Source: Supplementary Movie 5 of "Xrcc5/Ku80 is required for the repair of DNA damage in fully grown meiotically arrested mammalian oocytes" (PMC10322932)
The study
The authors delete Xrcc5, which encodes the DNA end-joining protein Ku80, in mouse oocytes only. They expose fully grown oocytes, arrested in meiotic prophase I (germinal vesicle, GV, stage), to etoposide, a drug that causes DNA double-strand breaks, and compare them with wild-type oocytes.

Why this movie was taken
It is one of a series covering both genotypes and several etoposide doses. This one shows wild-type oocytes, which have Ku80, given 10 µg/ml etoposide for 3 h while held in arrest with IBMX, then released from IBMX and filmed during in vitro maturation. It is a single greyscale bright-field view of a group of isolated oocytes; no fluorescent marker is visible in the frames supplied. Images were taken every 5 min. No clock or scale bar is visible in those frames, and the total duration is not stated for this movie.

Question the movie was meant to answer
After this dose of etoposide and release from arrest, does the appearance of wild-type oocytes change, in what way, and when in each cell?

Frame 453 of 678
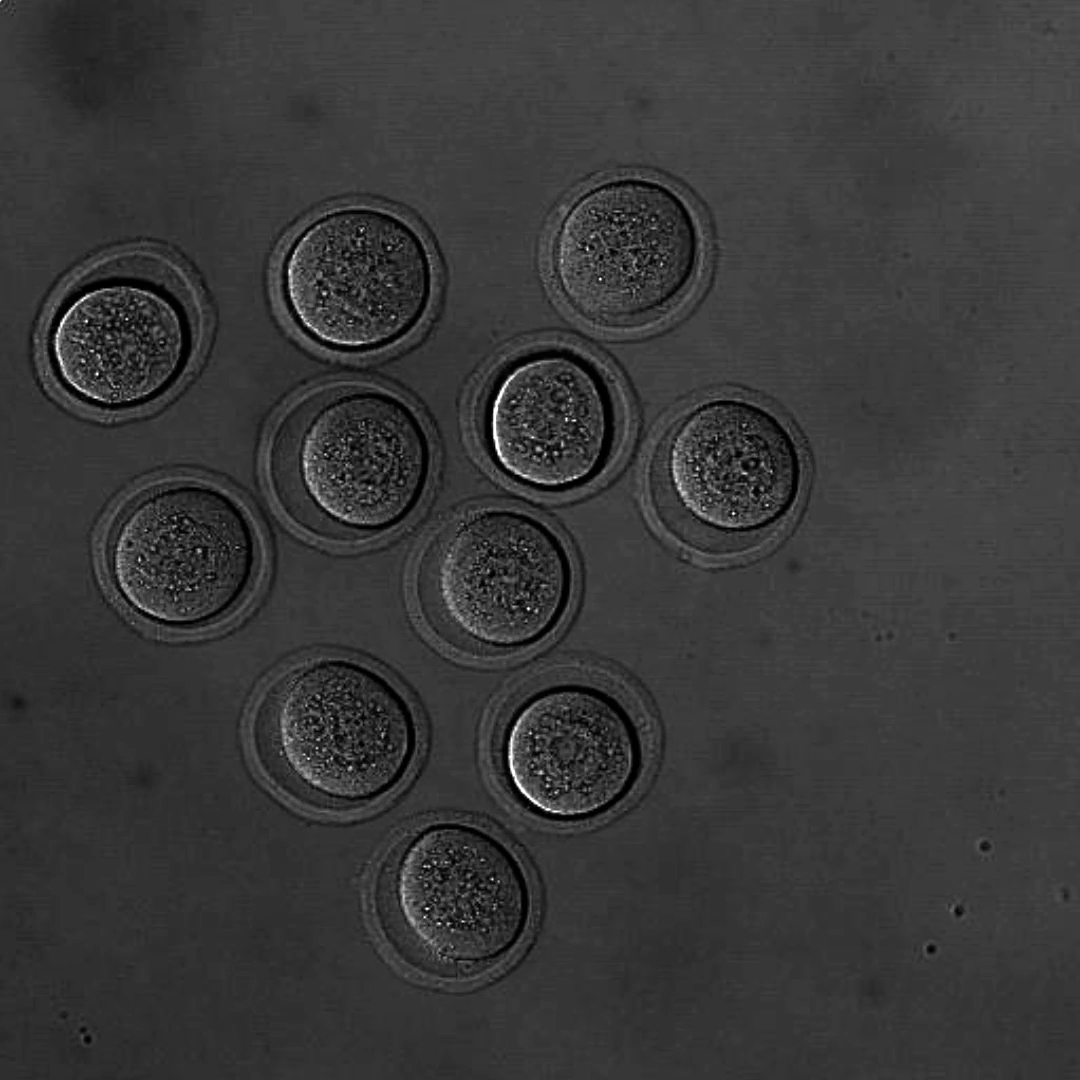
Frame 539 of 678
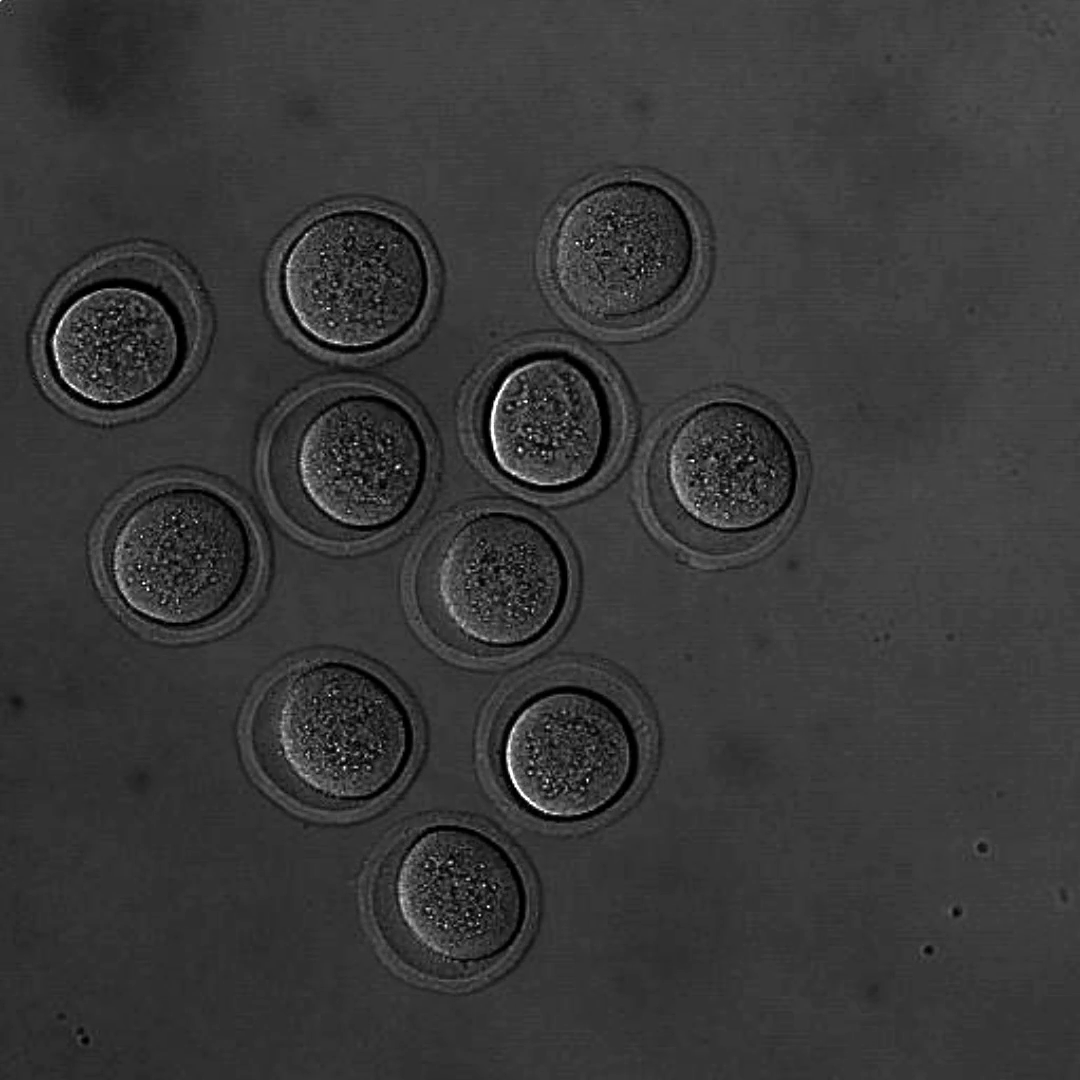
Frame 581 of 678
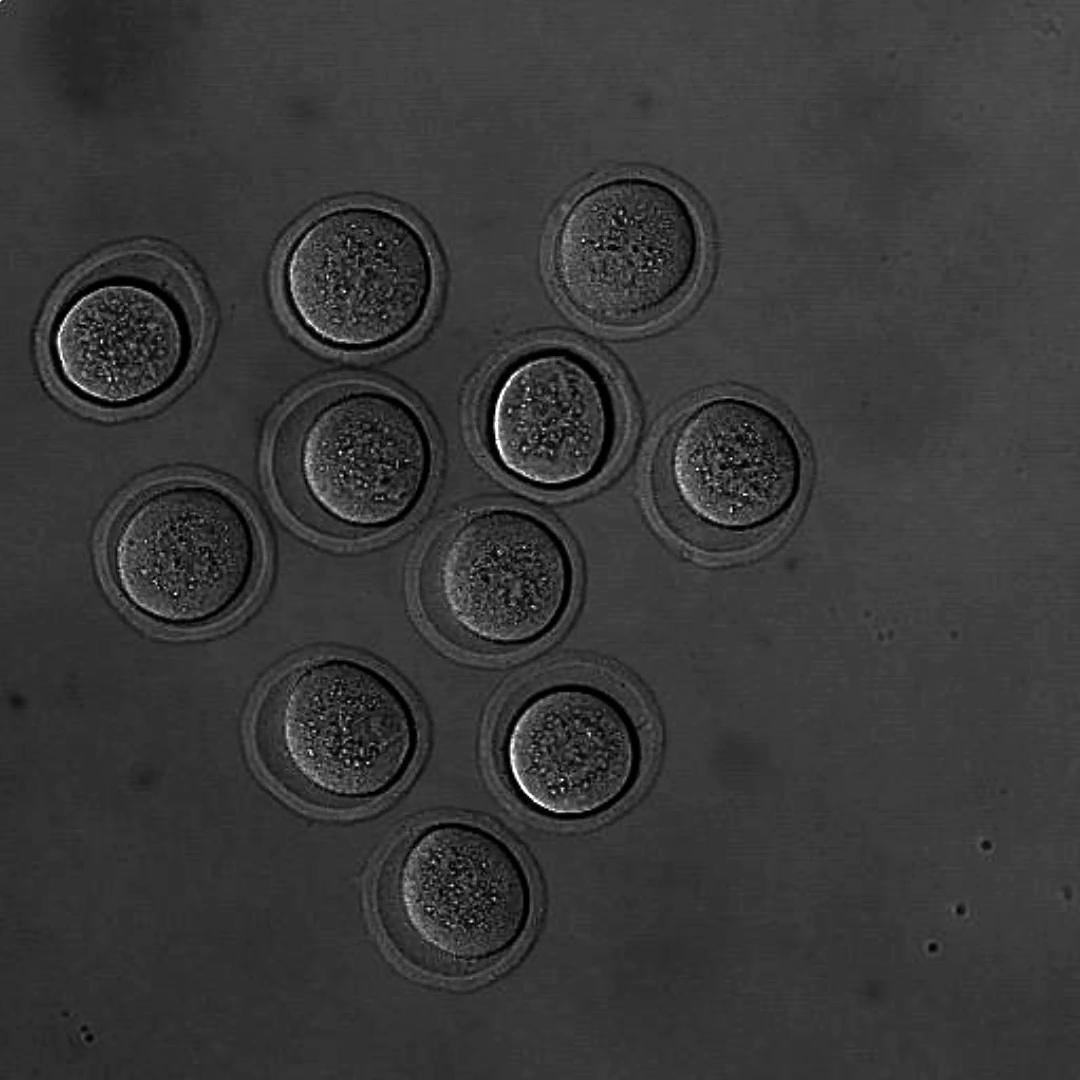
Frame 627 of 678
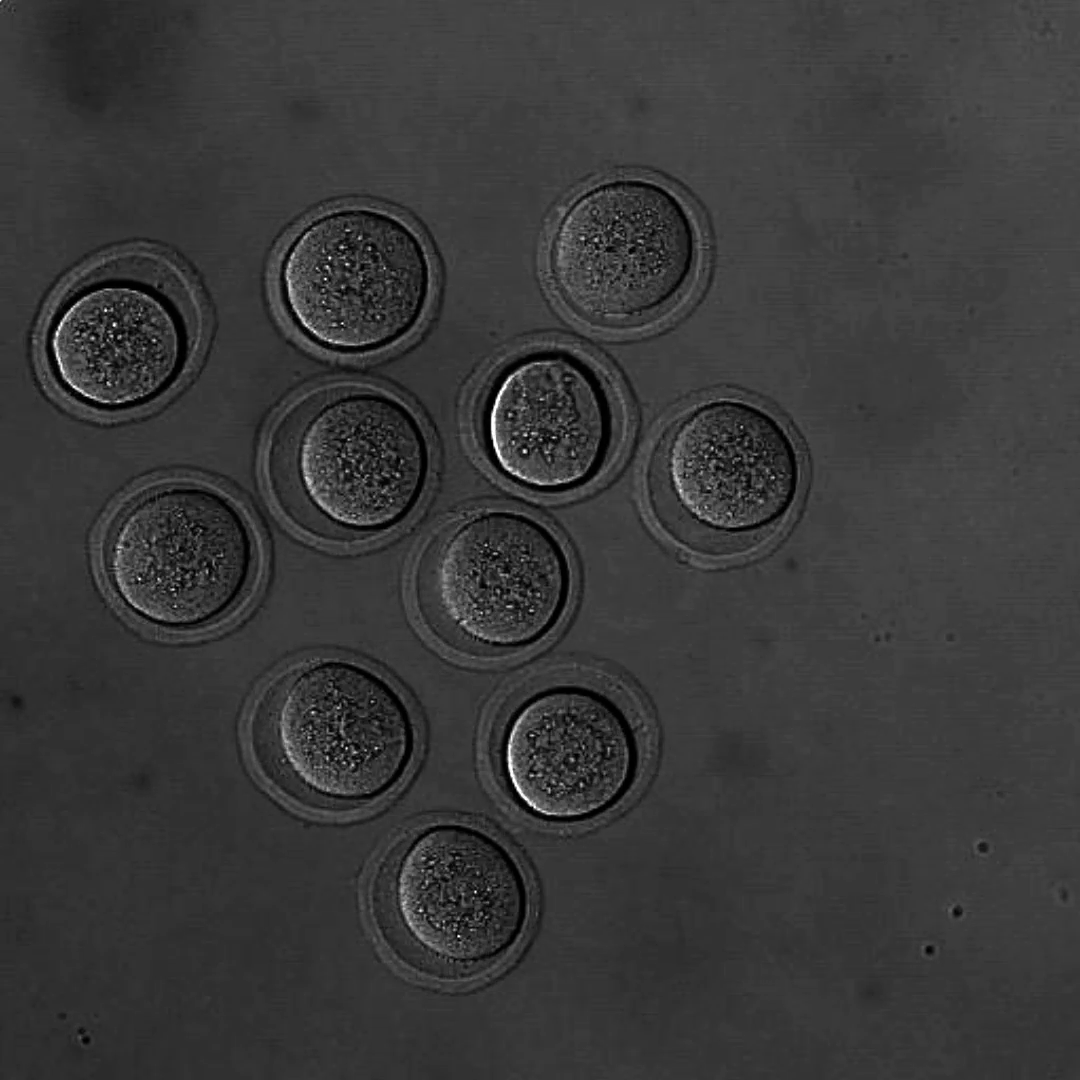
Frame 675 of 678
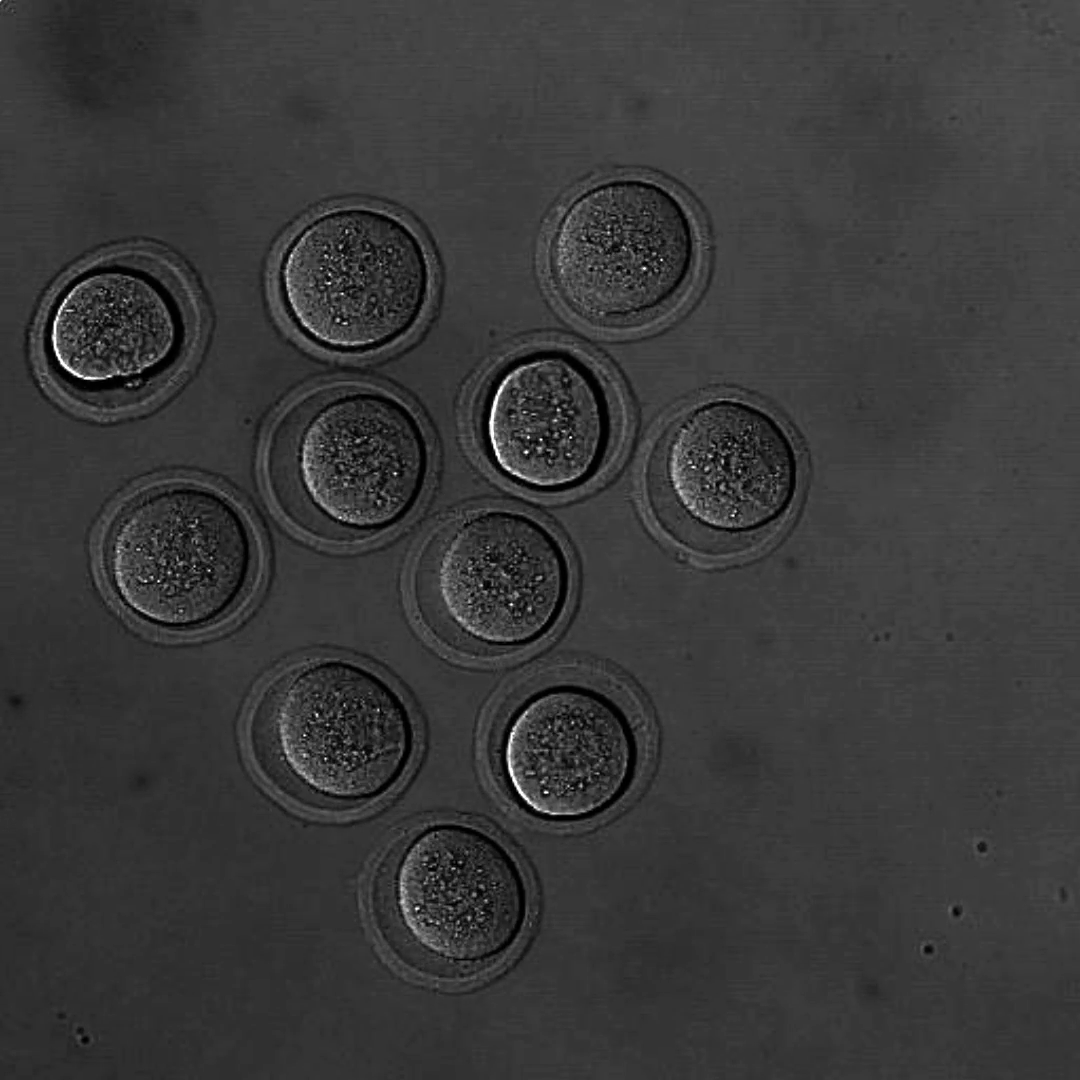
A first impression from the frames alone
The last oocyte to leave prophase is the only one to flatten, recoil from the zona and form a bleb. This oocyte keeps a crisp nucleolus at frame 78, after the other ten have lost theirs, and lacks one at frame 97. It is still round at frame 655. By frame 675 its lower side is flattened and indented, a small irregular bleb lies beside it, and the cell has moved toward the opposite side of its zona. Earlier cells stay undivided, so order of prophase exit does not predict order of division here. Inference: a longer stay in prophase might allow more end joining before chromosomes condense, or this cell carried less damage. One cell cannot separate these from coincidence, and early fragmentation could look the same.

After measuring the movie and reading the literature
One damaged egg starts dividing as filming ends
Of eleven wild-type mouse eggs given a moderate DNA-damaging dose, one, the last to leave its resting stage, shows what looks like the first minutes of a normal division before the film stops, and nothing in the sister films supports a link between leaving late and dividing.

What cannot be tested comes first. This movie has no DNA stain and no damage marker, and it stops within minutes of the event, so neither chromosome separation nor a finished polar body can be seen. Any cause rests on one cell.

Fully grown mouse oocytes with DNA breaks can enter meiosis but often stop at metaphase I, because the spindle checkpoint stays on. The movie shows eleven wild-type oocytes after 10 µg/ml etoposide. One of eleven changes shape at the end, and it is the last to leave prophase.

That observation holds. The left oocyte loses its nucleolus between 90 and 100 min, after all ten neighbours. It is round at 765 min, then its lower side flattens, the cell shifts across its zona, and a tiny protrusion appears at 785 min; filming ends at 790 min. Its centre moves 15.6 px in the last 30 min, against at most 1.5 px before.

Untreated oocytes show the likely meaning. In two of eight viewed, flattening, recoil and a tiny speck come 5 to 10 min before a full polar body. Five traced dividers recoil 5 to 16 px; three non-dividers 1.5 px or less. The interval from nuclear breakdown, about 690 min, lies within the untreated 525 to 730 min. Against this, the protrusion barely grew in its last 5 min. Blebs of heavily damaged Ku80-deleted oocytes look different, small and round and often at several sites, but some cells there have only one. I put polar body onset at about 80%.

Does late exit explain it? Nothing supports that. A dividing cell has one chance in eleven of being the latest, and the feature was chosen after seeing it. At half the dose, five wild-type oocytes left prophase later and were undivided at least 705 min afterwards. At 50 µg/ml, two very late ones were undivided at about 20 h. Because no oocyte divided in those movies, this fails to support a link but does not exclude a small effect. Among untreated cells, two of the three non-dividers were the latest to exit. Also, some neighbours were barely past the slowest untreated interval, so they may be slow, not arrested.

The source paper already contains the outcome. Supplementary Fig. 3 plots about 3% MII for wild type at this dose, although its Discussion says all arrested. It does not relate exit order to division. This is most likely an ordinary rare escape, caught at its start, with a coincidental rank.

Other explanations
1. EARLY FRAGMENTATION OR BLEBBING (about 12%). For: the protrusion is tiny and irregular, and there is no DNA stain. Against: in movie 12 (Ku80-deleted, 100 µg/ml) blebs are small and round, often several per cell, seen from about frame 201 and mostly regressing later. Here there is one site, preceded by flattening and a 15.6 px recoil. Several movie 12 cells do have a single bleb, so bleb number alone does not decide. The paper reports normal morphology at this dose.

2. ABORTIVE EXTRUSION, or a cortical bulge without division (about 8%). For: little growth between the last two time points; one Ku80-deleted oocyte in movie 6 (10 µg/ml) has a broad bulge lasting over 1.5 h that never separates. Against: that bulge develops over hours and shows no recoil by eye. The tracker gave 18.6 px for that cell at the end, which I attribute to loss of its faint outline, not to movement; this is a visual judgement.

3. DRIFT, FOCUS OR SPLICING (under 1%). Zona and neighbours do not move, and the event progresses over successive distinct images.

4. LONGER PROPHASE ALLOWED MORE END JOINING (about 5% as the cause). For: wild-type γH2AX falls over 3 to 6 h in arrest. Against: this cell gained only about 15 to 70 min over its neighbours, and five later-exiting cells in movie 3, at half the dose, did not divide. Untested directly.

5. LESS DAMAGE IN THIS CELL (cannot tell). Nothing in the movie measures damage. The paper cites work in which later entry goes with more damage, which would predict the opposite order.

6. NEIGHBOURS MERELY SLOW, not arrested (cannot be excluded for all). They are about 710 to 765 min past breakdown at the end, and the slowest untreated divider took 730 min. Some might have divided after the movie.

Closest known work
NEAREST: PMC10322932, the source paper (opened): same experiment; plots rare MII in wild type at 10 µg/ml. Left as new: only that this one dividing cell was also the last of 11 to leave prophase, which the evidence does not support as a relation.
- PMC13490734 (passages read): denuded oocytes given 10 µg/ml etoposide for 2 h at maturation onset complete maturation, while cumulus-enclosed ones arrest. Same drug and dose; extrusion despite damage is reported; no order-of-exit test in the passages seen. Untreated denuded oocytes reach about 88% extrusion by 11 h after breakdown.
- PMC5665484 (passages read): damage activates the spindle checkpoint and arrests meiosis I. Could explain the undivided neighbours.
- PMC10068936 (passages read): etoposide lowers polar body extrusion and blocking end joining lowers it further. Prophase length per cell is not tested in the passages seen.
- PMC6168559 (abstract only): cortical protrusion accompanies anaphase.

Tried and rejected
- Radial tracing of every outline: good for cells with a dark ring, unreliable for faint ones (TR, R, MC, BL, B here; cells 1, 2, 3, 4, 5 of movie 6 gave 5 to 19 px), so those were judged by eye from whole-frame sheets.
- Displacement flags in movie 7 (6.8, 5.8, 7.3 px): two viewed directly show no extrusion; the third lies under drifting debris and ends undivided.
- Breakdown time as a predictor of WHETHER a cell divides: no support in movies 1, 3 or 7. In untreated dividers it correlates with WHEN they divide (Spearman 0.68, p=0.04, n=9, times by eye).
- Movie 6 bulge as a second case: rejected, slow and never separated.
- Two literature searches on breakdown timing or prophase delay predicting rescue gave no direct match.
- Not run: a formal pooled test of exit time against division in treated cells; with one divider it would have almost no power.

